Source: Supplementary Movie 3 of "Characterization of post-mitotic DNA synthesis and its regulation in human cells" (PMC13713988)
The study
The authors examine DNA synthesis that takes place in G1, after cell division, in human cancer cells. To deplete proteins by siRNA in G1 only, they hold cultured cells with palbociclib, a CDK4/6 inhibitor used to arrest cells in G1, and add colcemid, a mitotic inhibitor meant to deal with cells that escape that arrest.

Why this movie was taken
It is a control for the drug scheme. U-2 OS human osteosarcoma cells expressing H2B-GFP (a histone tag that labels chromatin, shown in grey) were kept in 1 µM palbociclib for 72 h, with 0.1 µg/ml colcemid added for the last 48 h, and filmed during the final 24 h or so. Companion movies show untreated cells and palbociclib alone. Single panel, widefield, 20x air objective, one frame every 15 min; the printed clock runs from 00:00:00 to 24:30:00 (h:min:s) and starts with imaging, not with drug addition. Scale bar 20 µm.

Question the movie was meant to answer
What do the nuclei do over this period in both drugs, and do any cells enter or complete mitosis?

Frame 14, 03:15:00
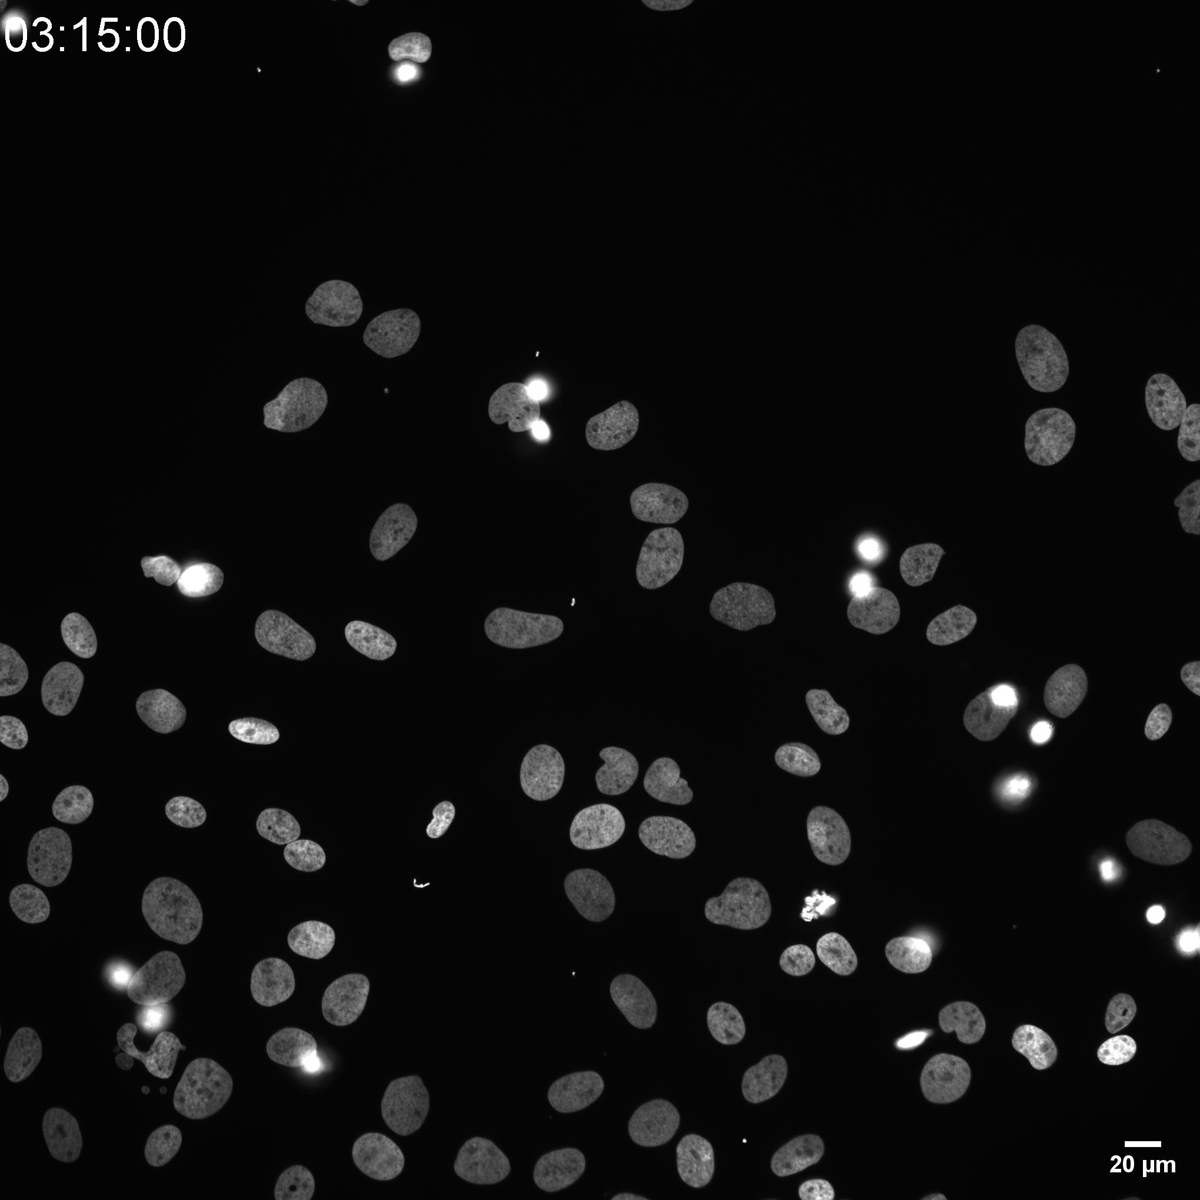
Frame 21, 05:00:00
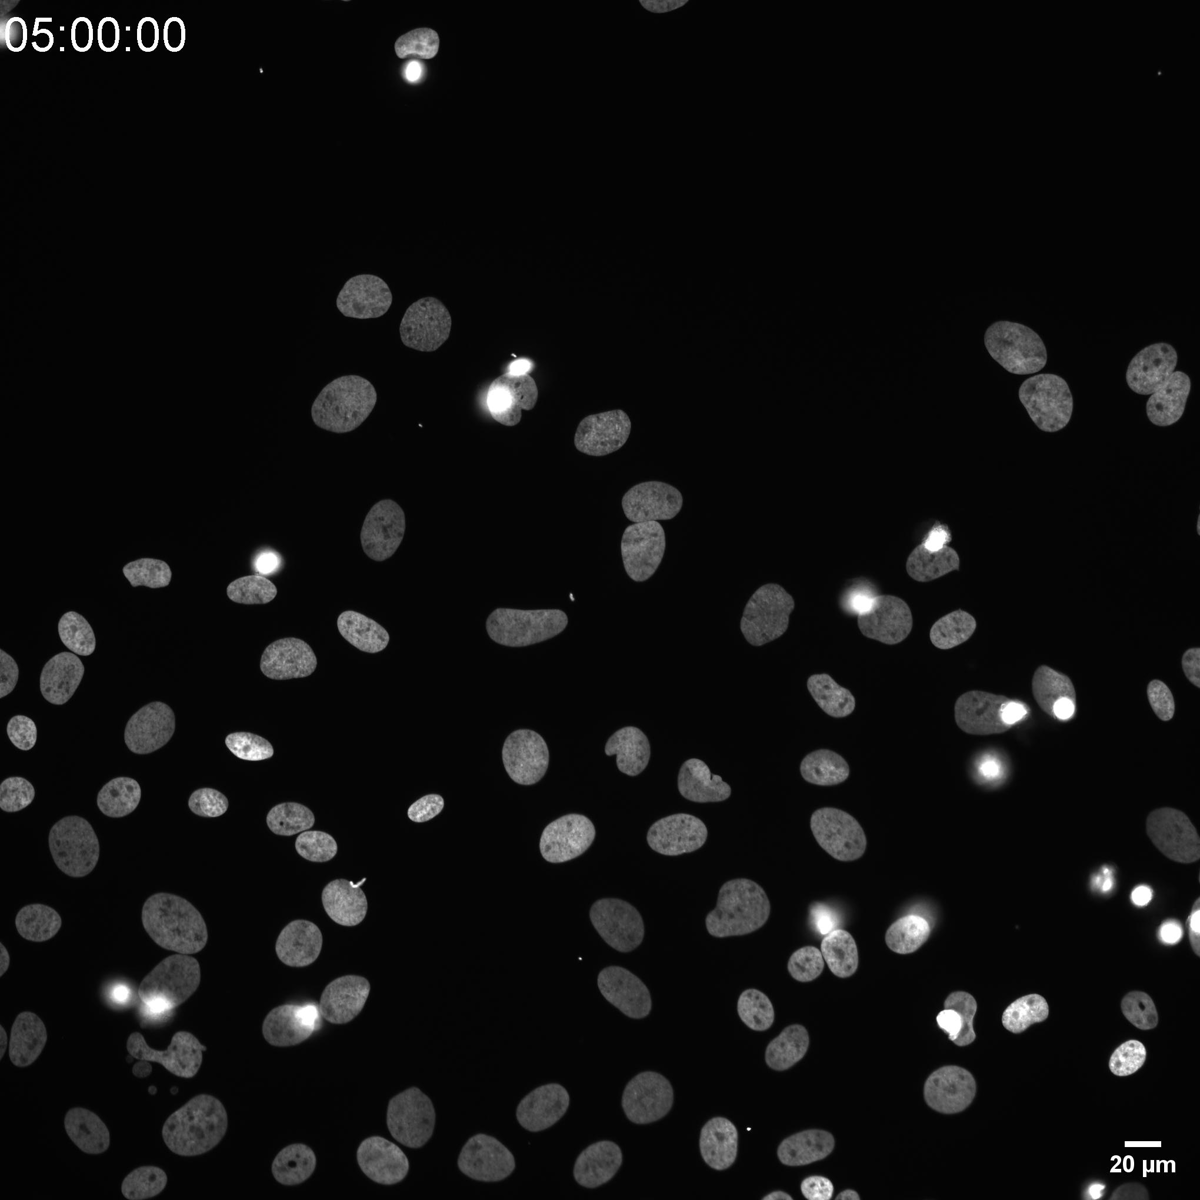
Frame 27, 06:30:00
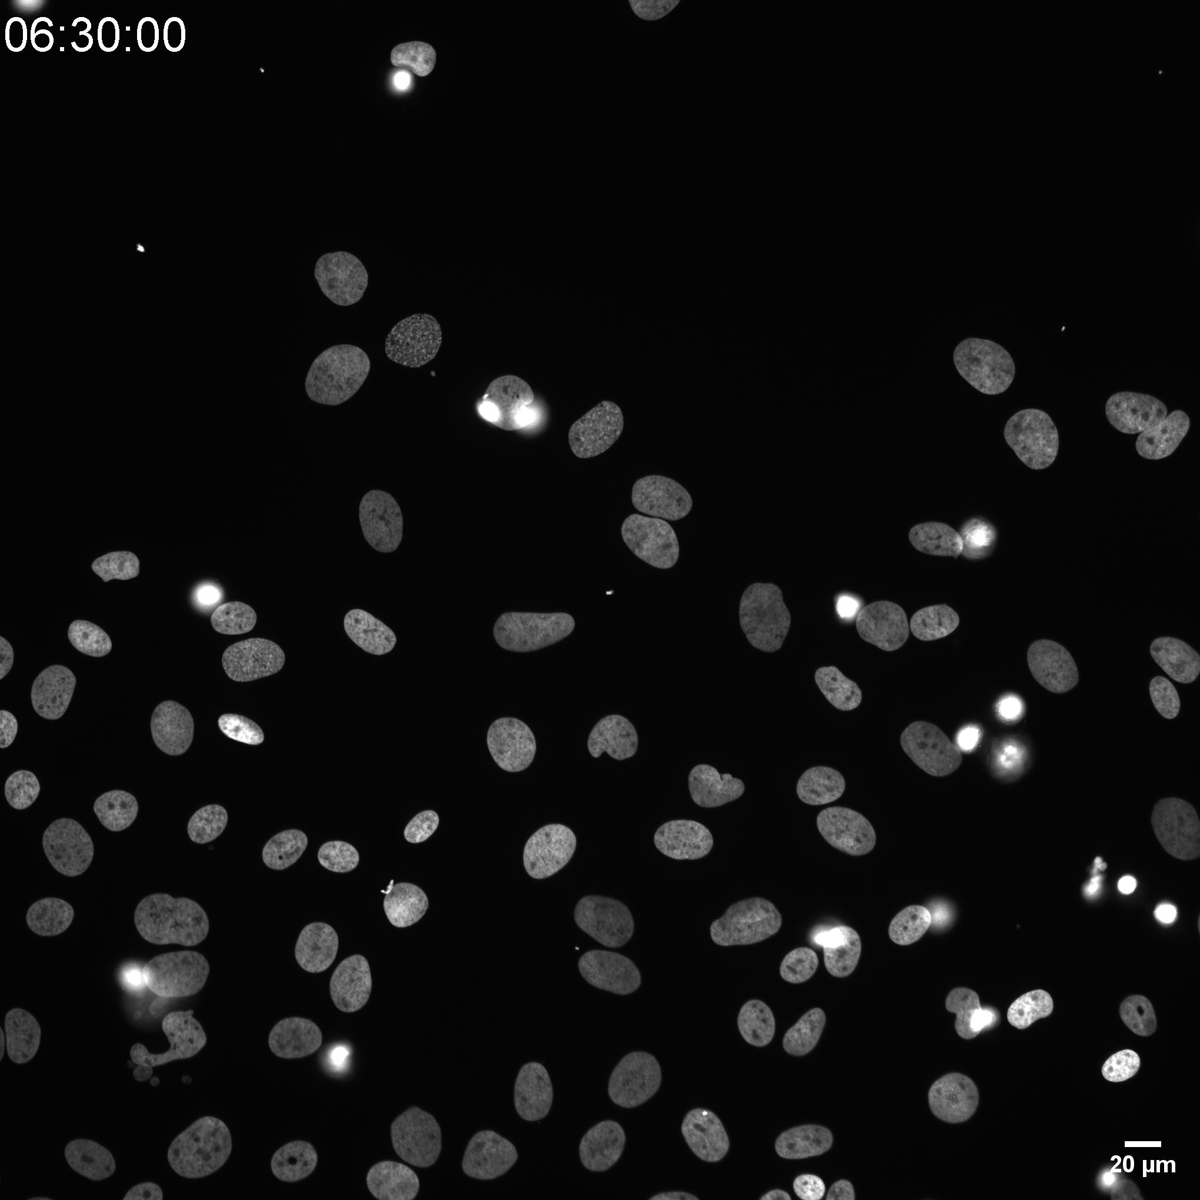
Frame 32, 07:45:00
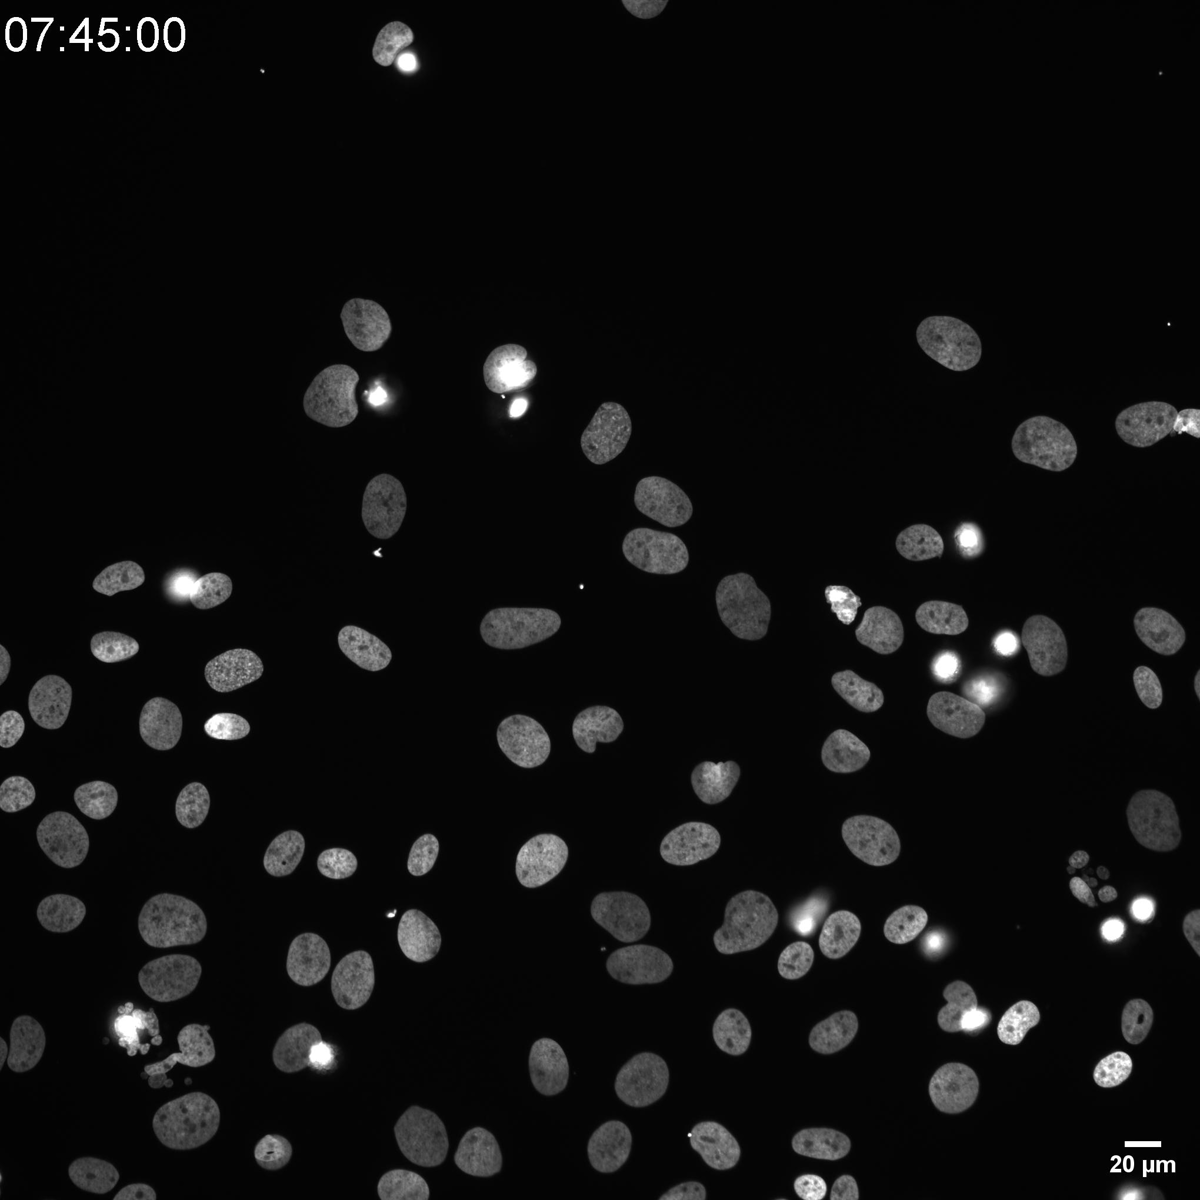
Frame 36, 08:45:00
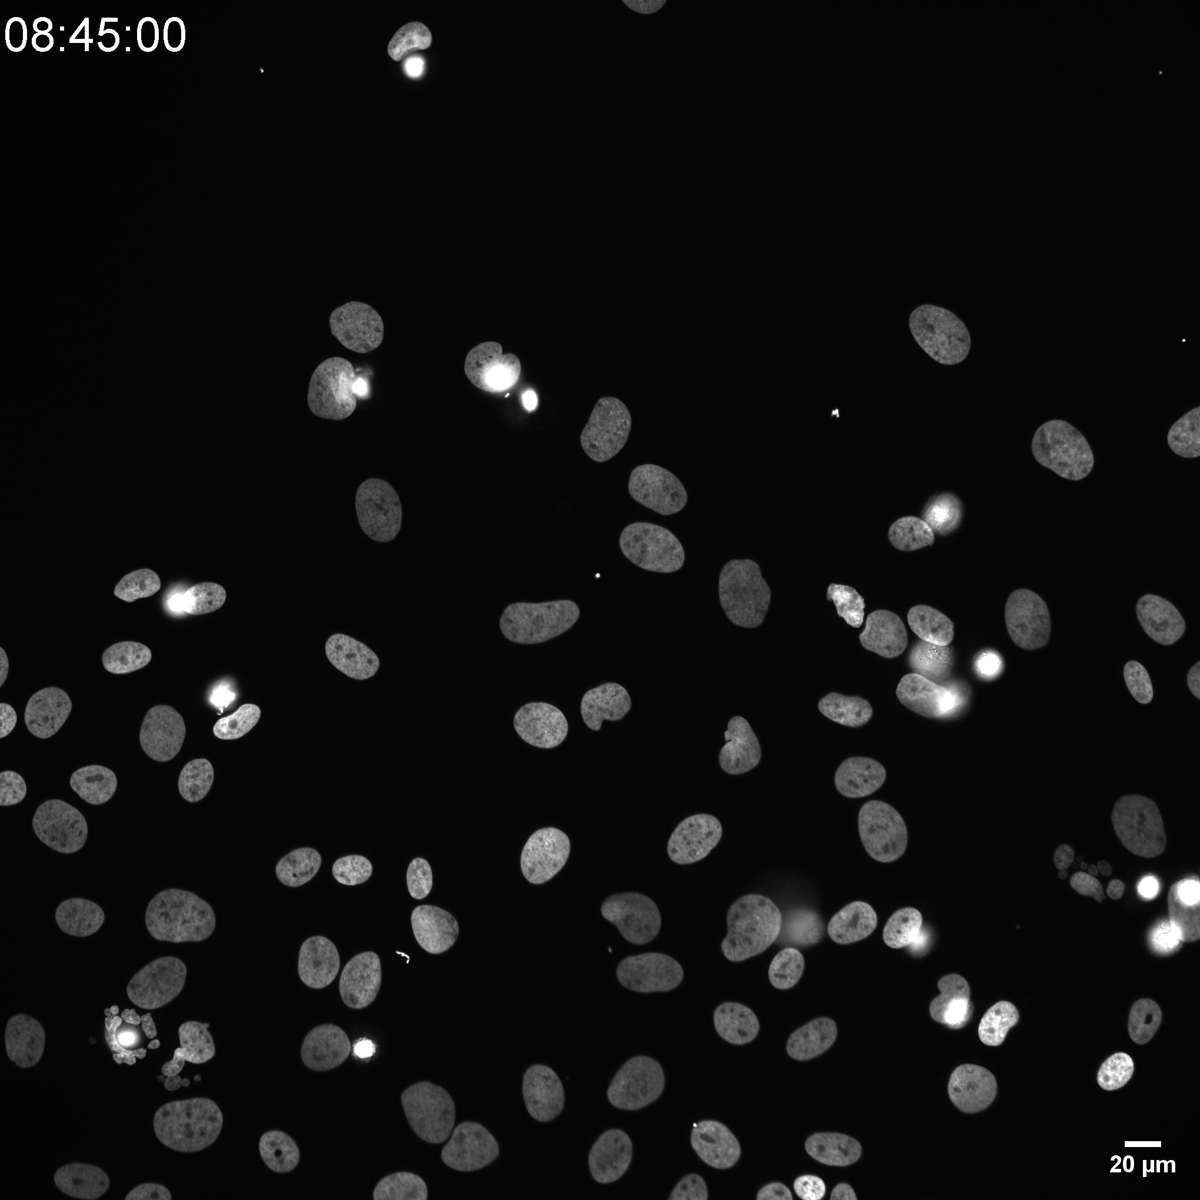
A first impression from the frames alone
Leaked cells slip out of colcemid arrest and rejoin the interphase population without dividing. Seen: nuclei condense by 03:15, 06:45 and 08:15, show no paired sister sets, and later re-form as a speckled oval, an oval with small satellites, and a C-shaped nucleus with micronuclei. The second and third cells are secure, but the first was followed through overlaps. Established: slippage returns cells to interphase with replicated DNA. Inference: colcemid prevents division here but does not remove leaked cells, so a supposed G1 population would contain some tetraploid, micronucleated cells whose DNA synthesis or repair could be misread as G1 activity. A count of divisions would miss them.

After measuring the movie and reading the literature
Cells slip out of colcemid arrest without dividing
In cells kept in a G1-blocking drug plus colcemid, some that leaked past the block condensed their chromosomes for about 6 to 16 hours and then rebuilt one nucleus, or a nucleus with fragments, without dividing: none of four filmed entries divided, two certainly and one probably returned to interphase, and one was still condensed at the end.

What cannot be shown comes first. The movie has one histone channel, so DNA content, cyclin state and DNA synthesis in these cells are untested, and the colcemid time-lapse was done once.

Palbociclib holds most of these cells in G1, and colcemid is there so that an escapee cannot divide back into G1. Of four entries filmed from prophase, none divided; two certainly and one probably returned to interphase, and one was still condensed 9.75 h later. A cell in the upper left stayed condensed for 13.75 h and opened into one oval with small satellites. A cell on the left re-formed after about 6.25 h as a C-shaped nucleus with micronuclei. Its chromatin had parted unequally for about an hour before coming together, which corrects the first reader. The third, lower centre-right, has blurred and perhaps double bodies midway, but its later mass is continuous up to re-formation. Four other nuclei re-formed from chromatin already condensed when first seen.

Could these be single daughters? In the control movies each daughter holds 0.50-0.53 of its parent's histone signal in eight of eight measurable divisions. Set against undivided neighbours, the three re-formed nuclei keep 0.84-0.92. That excludes halving, though it sits at or below the low edge of the neighbours, so slight chromatin loss or little histone build-up during mitosis is possible. Without colcemid, 18 of 19 detected condensations gave two daughters. Slippage is the plain reading; the doubled genome and the missing spindle are inferred.

The source paper plots what this predicts without naming it. Low-EdU 4N cells are 43.4% with both drugs, against 6.3% and 6.0% with palbociclib for 24 and 72 h, and many cells above 2N are low in cyclin A, although others are high. It scores M/G1 transitions as zero with colcemid, says G1 re-entry was effectively blocked and tells reviewers that no cells exit mitosis and enter G1. Taken literally, the movie disagrees with that last statement.

The warning that slipped cells would be misread as G1 is mostly answered, because readouts are gated on 2N DNA for this kind of reason. A small leak through fragmented nuclei is possible but nothing here shows it.

Slippage in colcemid, micronucleus clusters included, is known, and mitotic arrest damages telomeres in this line. What is left is a correction to how one control is worded.

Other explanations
1. Missed division, the re-formed nucleus being one daughter: about 0.03 for cells 2 and 3, 0.07 for cell 1. For: 15-min sampling; cell 3 parted for about an hour; cell 1 has two blurred bodies; and one untreated division looked like a single lobed nucleus for several frames because its daughters overlapped. Against: signal x1.20-1.24 where a lone daughter would give about x0.7 after field brightening, and no second daughter is seen.
2. Wrong track: about 0.15 for cell 1, under 0.05 for cells 2 and 3. From f55 cell 1's mass is continuous to re-formation, so a re-formation happened whatever its origin.
3. Division attempted and undone (partial cleavage that regresses) rather than slippage with no furrow: about 0.3 for cell 3 as a description of its path. The end state is the same. Membrane was not imaged.
4. Death: about 0.05 for cells 1-3, which decondense and persist for 4-10 h. Likely for many round bright bodies and the lost right-hand cluster.
5. Nuclear shape not due to colcemid: true for some, since lobed nuclei occur with palbociclib alone. Hence only tracked re-formation counts.
6. Focus or saturation artefact: about 0.02 for cells 2 and 3.
7. The 4N peak as G2 arrest or skipped mitosis: contributes an unknown share.

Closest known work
NEAREST, opened: PMC6274067 (passages), a review of tetraploids after slippage in microtubule poisons, with micronuclei, multinuclei and, in colcemid-treated A9 and CHO cells, clustered micronuclei with no main nucleus. Same: exit without cytokinesis, same nuclear forms, same drug. Differs: rodent cells for the clusters, no CDK4/6 inhibitor. LEFT AS NEW: only that it happens in this palbociclib plus colcemid G1 scheme in U-2 OS and is not counted by its M/G1 scoring.
Opened: PMC4882748 (passages), U2OS held in nocodazole lose TRF2 and gain telomeric gammaH2AX over hours, and slipped cells are said to respond in interphase. Same line and a telomere link; no palbociclib, and no re-formation movie in the passages read.
Abstracts only, not opened: PMC3006339 (death against slippage in single cells); PMC2946930 (escape from spindle poisons is slippage); PMC6450912 (exit without segregation or cytokinesis); PMC12316910 (tetraploid G1 cells by mitotic bypass after G2 damage, a rival route to 4N); PMC8219667 (earlier post-mitotic RPA and DNA synthesis study).

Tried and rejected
Automated condensation detector: caught only 2 of the 4 known entries in Movie 3 (f14 and f60, not f28 or f34) and gave false hits when bright cells drifted over nuclei, so it gives no rate. An untreated event (f43, 451,861) looked like a single re-formed nucleus, a possible slippage without drug; a closer look shows overlapping daughters that separate by f58. Two very bright nuclei at lower right in f1 have no filmed history and are not counted. Nuclear size: larger with colcemid (median 1874-2278 px) than palbociclib alone (1212-1372) or untreated (998-1135) at the same scale bar, but G1 growth, field and threshold differ, so not proof of tetraploidy. A crumpled nucleus at upper left, f4-17, was not condensed before and is a shape change.

